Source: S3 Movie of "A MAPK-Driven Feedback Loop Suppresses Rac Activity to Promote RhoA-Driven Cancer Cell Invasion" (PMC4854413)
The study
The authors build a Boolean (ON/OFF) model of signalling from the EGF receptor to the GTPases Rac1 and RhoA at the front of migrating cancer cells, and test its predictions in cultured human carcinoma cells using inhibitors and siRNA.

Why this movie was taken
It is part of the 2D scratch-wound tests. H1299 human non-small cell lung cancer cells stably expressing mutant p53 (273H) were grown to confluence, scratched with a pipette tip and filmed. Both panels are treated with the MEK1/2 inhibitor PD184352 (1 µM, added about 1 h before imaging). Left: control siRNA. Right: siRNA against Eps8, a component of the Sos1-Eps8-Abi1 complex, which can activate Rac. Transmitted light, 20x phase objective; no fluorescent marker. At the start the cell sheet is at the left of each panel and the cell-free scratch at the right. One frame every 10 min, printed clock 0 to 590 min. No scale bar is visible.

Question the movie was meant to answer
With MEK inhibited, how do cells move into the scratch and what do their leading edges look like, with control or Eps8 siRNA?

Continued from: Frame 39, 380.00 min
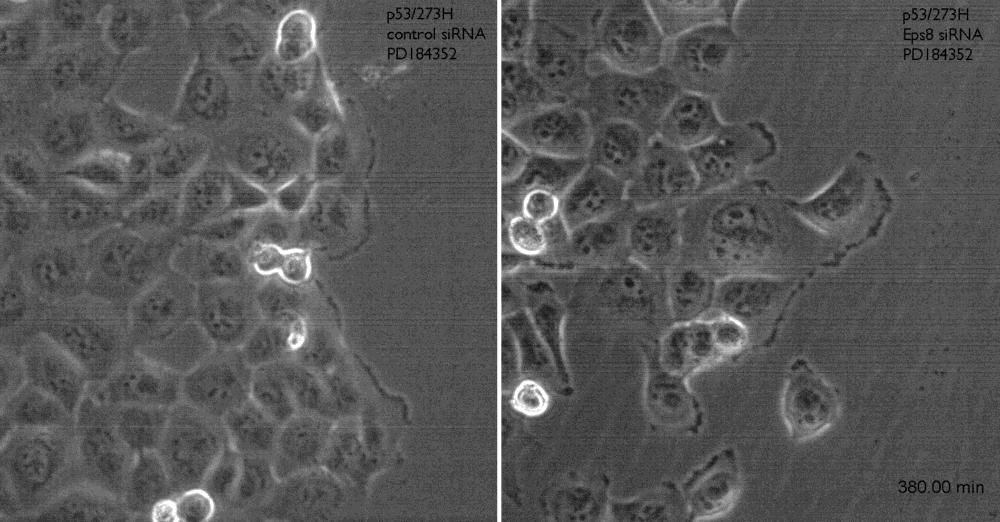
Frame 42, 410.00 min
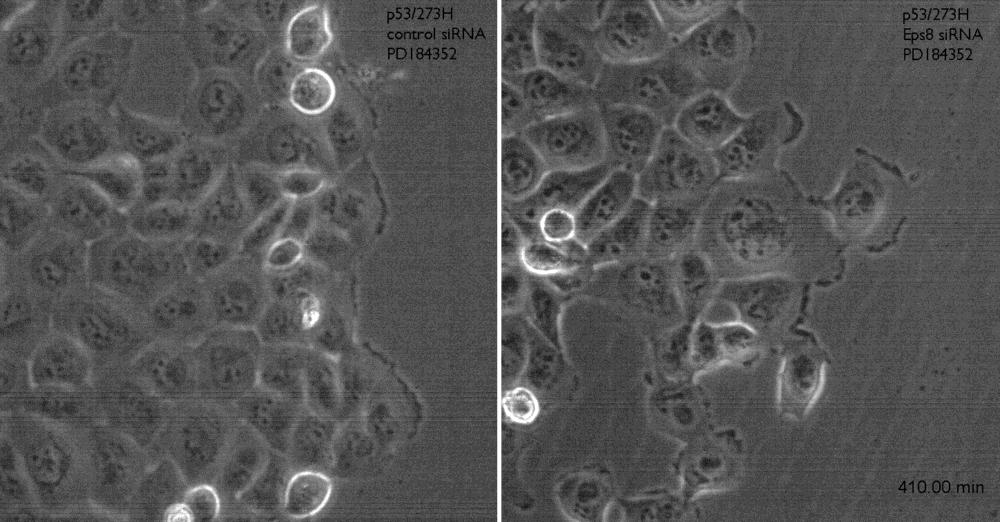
A separated Eps8 siRNA cell now meets the sheet again, so fragmentation of its edge is partly reversible. The isolated cell keeps crawling along the scratch toward the giant cell's group, then narrows by 410 min, its rim meeting or nearly meeting the rim below the giant cell. Further down, a lower edge cell moves up as the cell above reaches toward it, largely closing the opening to the internal gap. New junctions may form, but phase contrast cannot show them. The leader's concave rear fills in and its contact with the giant cell broadens; its rim splits into two arcs without clear gain. Behind it, another rim collapses at 400 min and returns by 410, so Rac-type assembly still pulses. In a pair of spheres far behind the front, long rounded since it came into view, one cell begins to flatten.

In the control, one daughter of the divided edge cell spreads by 400 min while the other is only beginning to; neighbours largely fill the notch. The uppermost pair becomes one smooth oval by 400, making furrow regression more plausible. Two more cells round up, probably for mitosis, while shared rims persist with modest advance.

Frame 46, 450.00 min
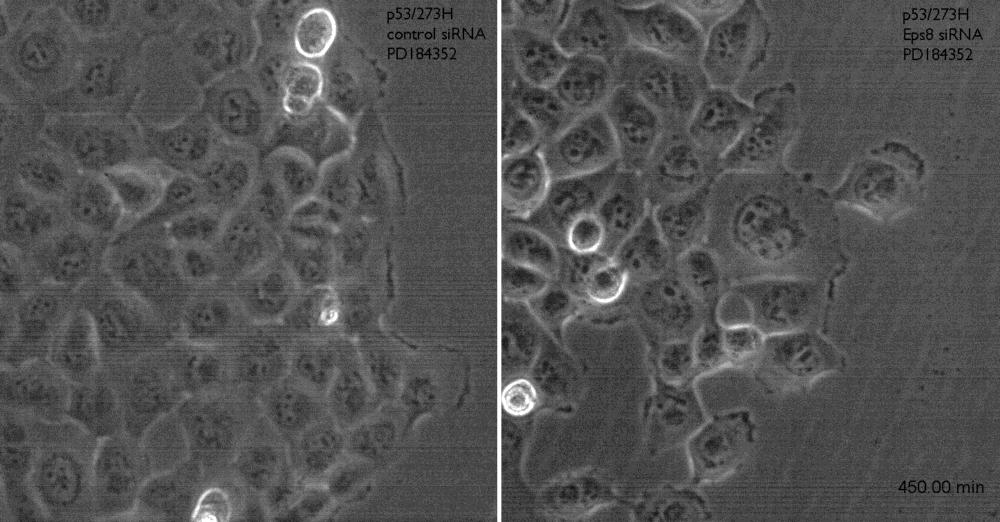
With Eps8 siRNA, one detached cell rejoins the sheet while the leader nearly leaves it. The formerly isolated cell pulls in its trailing point between 420 and 430 min and spreads against the cells below the giant cell, confirming the return. The leader's broad contact shrinks to a pointed strand; its rear turns smooth and bright while a thick rim persists ahead, suggesting contraction against a remaining attachment as Rac-type assembly continues. The giant cell's rim pulses without clear gain. A lower edge cell moves outward but parts from the cell beneath, probably reopening the internal gap.

Control edge cells advance together behind long rims, the lower one furthest. One rounded cell there divides by 430 min and its daughters flatten, but the upper one yields unequal bodies by 420 that stay round: asymmetric division or blebbing.

In the Eps8 siRNA pair, the daughter I called flattening becomes compact again, so respreading failed or these cells are unhealthy.

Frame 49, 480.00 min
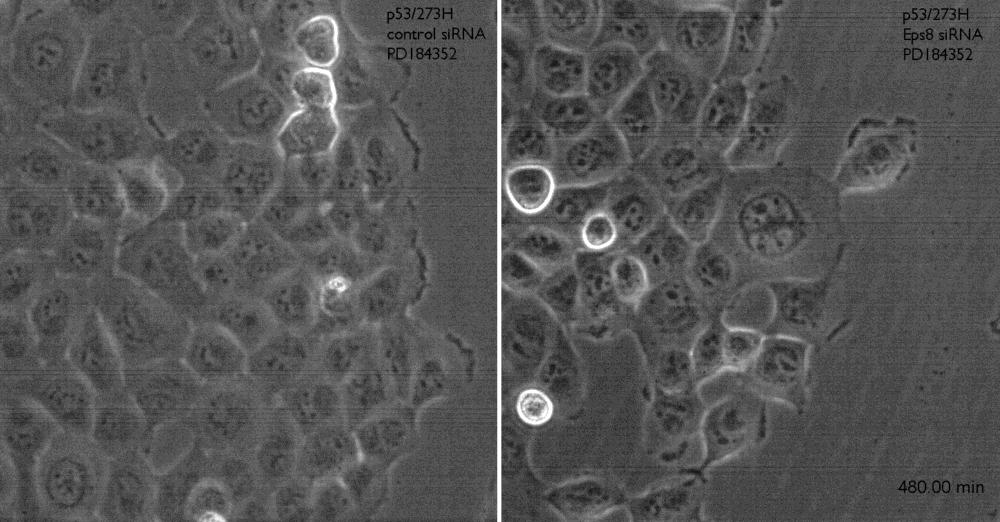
Attachments to neighbours now shape the Eps8 siRNA front more than a lack of protrusion does. The leader keeps a thick rim, but it shifts around the front while the cell swings along the scratch without outward gain. Its smooth, bright rear still tapers to a point at or near the giant cell, so Rac-type actin assembly is probably being offset by rear tension. The giant cell's rim thins and stalls. Two cells below it, an edge cell withdraws its pointed lamella and becomes a square with sharp corners, through junctional tension or early mitotic rounding. The lower edge cell regains contact by 460 min and stretches a tail to the cell beneath, so the opening I reported was brief.

Control neighbours gain modestly together as their long rim divides into bowed arcs; the lowest leader only redirects its rim.

An Eps8 siRNA cell behind the front rounds up, probably for mitosis, and one paired daughter flattens again. In the control, the small lobe merges into the round body by 470 min, favouring bleb retraction or a failed furrow over asymmetric division. Directly beneath it, another control cell, already drawn in at 450, thickens into an angular body with barred contents, probably chromosomes aligning for division.

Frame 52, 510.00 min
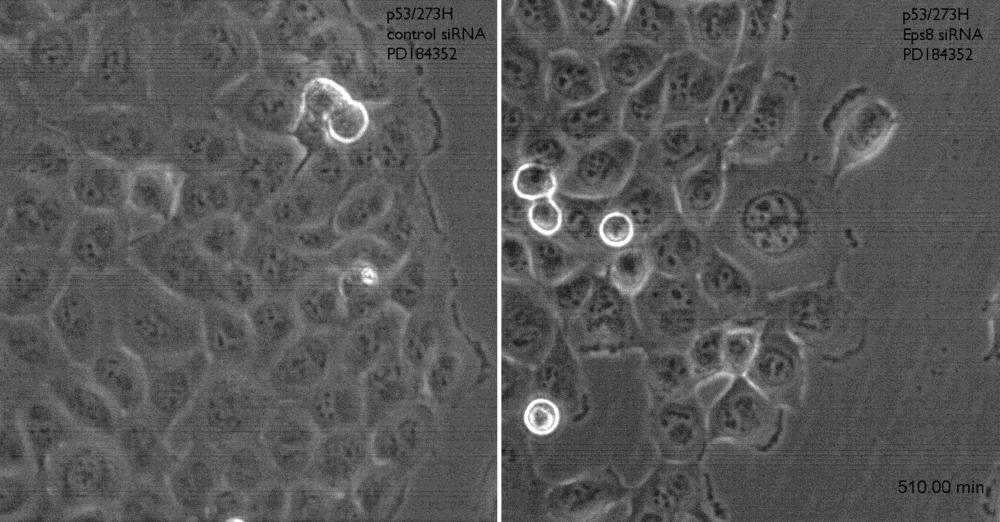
With Eps8 siRNA, the leader loses its outward direction rather than its ability to protrude. It throws a broad, rimmed lamella sideways at 490 min, then narrows, and by 510 its thick rim faces back toward the sheet while its outer side is smooth and bright. Its tail still tapers toward the giant cell, so Rac-type assembly has probably moved to a new side while contraction dominates the old front. The giant cell's rim flares at 490 min, then shrinks to a fragment, but the cell below it extends a rounded lamellipodium outward. The lower edge cell frees its tail by 500 min and then builds a thick rim, again linking rear release to protrusion. The square cell softens and respreads, favouring tension over mitosis. The round cell behind the front cleaves by 490 min, confirming mitosis. Across the scratch, dark-rimmed protrusions have begun to enter the field: cells from the opposite edge are closing the wound from the other side.

Control neighbours advance together, filling the notch above the lowest leader into one smoother front. In their rounded cluster, the angular cell divides by 500 min; one daughter tapers as it respreads and the other stays round against the older round body. The top cell, formed by the merged pair, flattens by 500, but whether as one cell or two is unclear.

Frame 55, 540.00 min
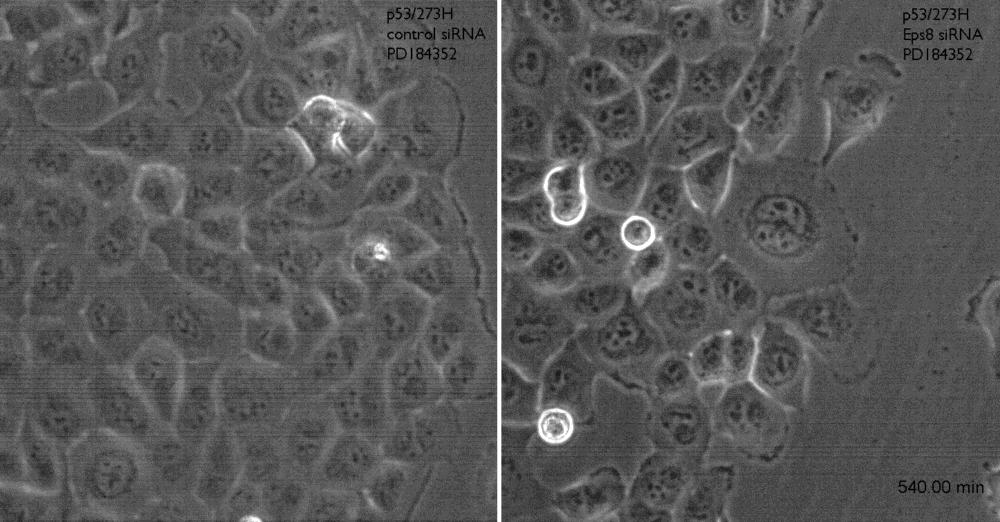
With Eps8 siRNA, the leader regains outward polarity. Its thick rim shifts from the sheet-facing side to the top by 520 min and the outer side by 530–540, as the narrow body spreads. Its tail still points toward the giant cell, so reorientation needed no visible rear release. Rac-type actin assembly has probably relocated again, so direction, more than protrusive ability, is unstable. The giant cell's rim remains thin and broken. Below it, edge cells turn rims into wider lamellae with modest gain. Cells above the internal gap push into it, but the rim of one beside it fades, returns at 530 min and nearly vanishes.

Control neighbours advance together behind a longer shared rim; the lowest front reaches the field border, hiding its further gain. The two round bodies left in their cluster, a daughter of the recent division and the older round cell, flatten into angular shapes separated by a seam, so both survive and are reattaching.

The recently cleaved Eps8 siRNA pair presses into a two-lobed body, probably beginning to respread, though furrow regression is possible. One older daughter stays spherical.

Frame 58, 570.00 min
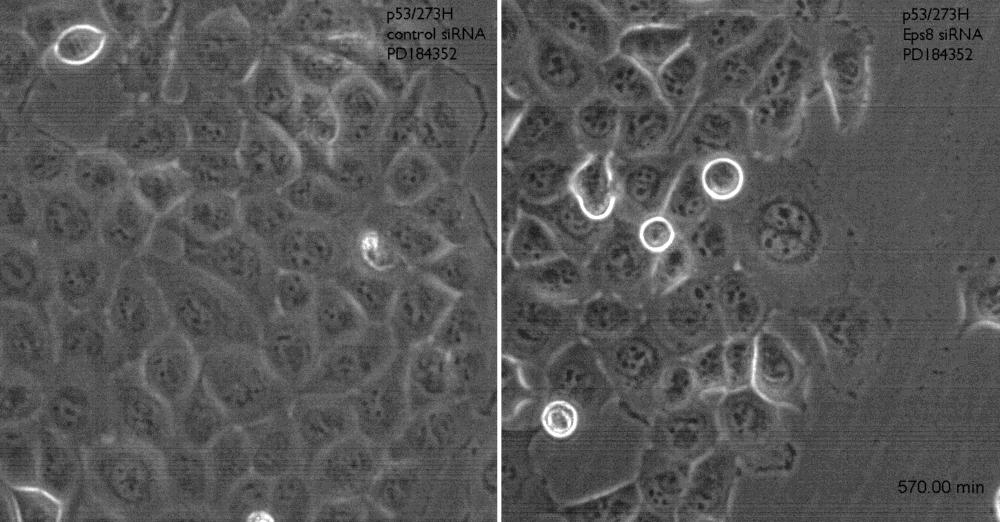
With Eps8 siRNA, the leader again loses its outward polarity, so the recovery I reported was brief. By 560 min its outer side is smooth and bright and its thick rim has moved to the end facing along the scratch, opposite a tail still drawn out to the giant cell. By 570 that tail has come free, the rim has faded to specks, and the narrowed body has moved along the scratch. Stored tension probably pulled the cell toward its rim when the rear let go. The giant cell's rim fades while its nuclear region inches forward. Further down, rims break up on one edge cell, while another drives out a thick-rimmed lamellipodium, so Rac-type assembly remains local. At the far border, the visible cell from the opposite edge pulls in to a concave shape.

Control neighbours advance together, their shared front nearing the field border. Their rounded cluster largely flattens by 560–570 min, so its cells do respread after a long delay.

One cell in each sheet rounds up, probably for mitosis: the Eps8 siRNA cell goes from triangle to sphere. The Eps8 siRNA pair loses its waist without visibly separating, so furrow regression, a possible route to binucleate cells, is now as plausible as respreading.

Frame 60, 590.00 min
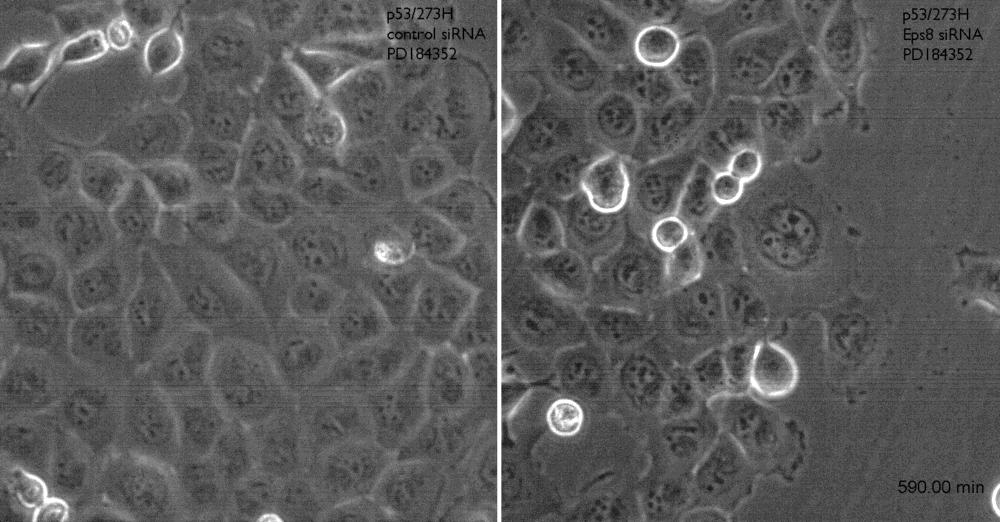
With Eps8 siRNA, the leader rebuilds protrusion quickly after freeing its rear. By 580 min, within about 10 min of being seen free, it has a scalloped rim on its outer side and a dark tip on its trailing end; by 590 its outer side is flatter. It gains no outward ground, however, and now lies against the upper edge cells, so it is probably rejoining the sheet. The giant cell's rim stays in fragments. The cell below it throws out an arc at 580 min, then loses most of it, while the lowest edge cell builds a long scalloped rim. Rac-type assembly evidently still pulses cell by cell. The cell at the far field border belongs to the opposite scratch edge.

The round Eps8 siRNA cell cleaves by 580 min, confirming mitosis; two others round up. The pair still has not visibly separated.

In the control, the barred cell gives way to several bright bodies by 590 min, probably a division, perhaps multipolar, and a second cell far behind the front divides; the field border hides further advance.

Overall, protrusion survives in both sheets, but the control advanced more cohesively; one field each cannot prove that Eps8 loss caused this.

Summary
Carcinoma cells entered the scratch by repeatedly extending lamellipodia, probably through Rac1-driven branched actin, and pulling up their rears by contraction, probably RhoA-dependent. No marker tested these signals here. In both sheets, rims formed and faded within tens of minutes, so advance came from the extensions that held.

Control cells moved as a connected sheet with almost no gaps behind the edge. Their shared rim broke and re-formed, they gained ground steadily, and they largely reached the field border by 590 min. Rounding and division notched this front only briefly.

The Eps8 siRNA sheet advanced less evenly and nearly stopped gaining after about 450 min. A gap opened behind its edge by 50–60 min and a bridge broke by 250. The pocket behind the giant cell sealed by 330 min, and a detached cell rejoined by 450. A leader stretched away, changed direction repeatedly, lost its tail by 570 min and ended against the upper edge cells. The isolated cell at the far border is not this leader: it entered from the opposite scratch edge from 480 min.

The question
With MEK inhibitor, control cells migrate collectively, with broad, low lamellae and long shared rims (290, 450 min). Eps8 siRNA cells also make broad, thick-rimmed lamellipodia (0, 140, 450 min), so normal Eps8 levels are not strictly needed for protrusion. Their rims are usually shorter and belong to single cells, and their edge is ragged, with gaps, tails and near-detached leaders. By 400–480 min the Eps8 siRNA front had gained roughly 55–65% of the control distance, before the control met the border.

Within this movie, MEK's effect cannot be judged. In another movie of this study, however, the same mutant-p53 cells without inhibitor scatter, with tails and wide gaps behind the front, whereas a different MEK inhibitor, AZD6244, keeps them in a sheet. The Eps8 siRNA sheet thus looks partly like uninhibited mutant-p53 cells, as if Eps8 were needed for MEK inhibition to hold the sheet together. A plausible mechanism is a changed Rac1/RhoA balance rather than loss of protrusion. Mutant p53 promotes EGFR and integrin recycling, which represses Rac1 and favours RhoA (PMC9231559). In the study's biosensor movies of A2780 cells, MEK inhibitor raises Rac1 activity at a protruding end, and Eps8 siRNA gives low Rac1 and high RhoA. In pancreatic cancer cells, Eps8 loss raises RhoA activity and slows migration (PMC5601247).

This remains tentative. The biosensor movies show single cells of another line on 3D matrix. The present panels lack knockdown measurement and replicates, and a giant cell already dominated the Eps8 siRNA edge at the start.

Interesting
1. Eps8 siRNA cells often protruded or turned outward soon after a tail broke (320–330, 370, 500 min), and the leader regrew a rim about 10 min after 570, though without outward gain. Yet it also re-aimed its rim at 520–540 min with its tail still drawn out, so release is not required. Falling tension may permit Rac activation. The sequence is fairly clear, but the cause is not. Laser-cutting tails while imaging a Rac1 FRET sensor would test it.

2. Cells kept dividing to the end despite MEK inhibitor, and daughters usually rejoined the sheet. They may already have passed the ERK-dependent G1 step, or inhibition may be incomplete. Division also continued for 16 h under the other inhibitor, so mitosis alone is weak evidence of drug failure. Phospho-ERK blots and a FUCCI reporter over 24–48 h would separate these.

3. Some cells suggest genome instability in both sheets. A control cell probably divided three ways (70–120 min). One control pair (340–400 min) and one Eps8 siRNA pair (490–590 min) each merged into a single rounded outline, through furrow regression or tightly pressed daughters; another control pair pressed together at 140–170 min yet respread, so pressing alone proves nothing. The giant cell later shows one very large round nuclear outline, nearly twice a neighbour's width, with an internal dark bar: one lobed polyploid nucleus or two pressed nuclei. Confidence is moderate to low. Histone and centrosome markers with DNA-content measurement, compared across siRNAs, would test this.

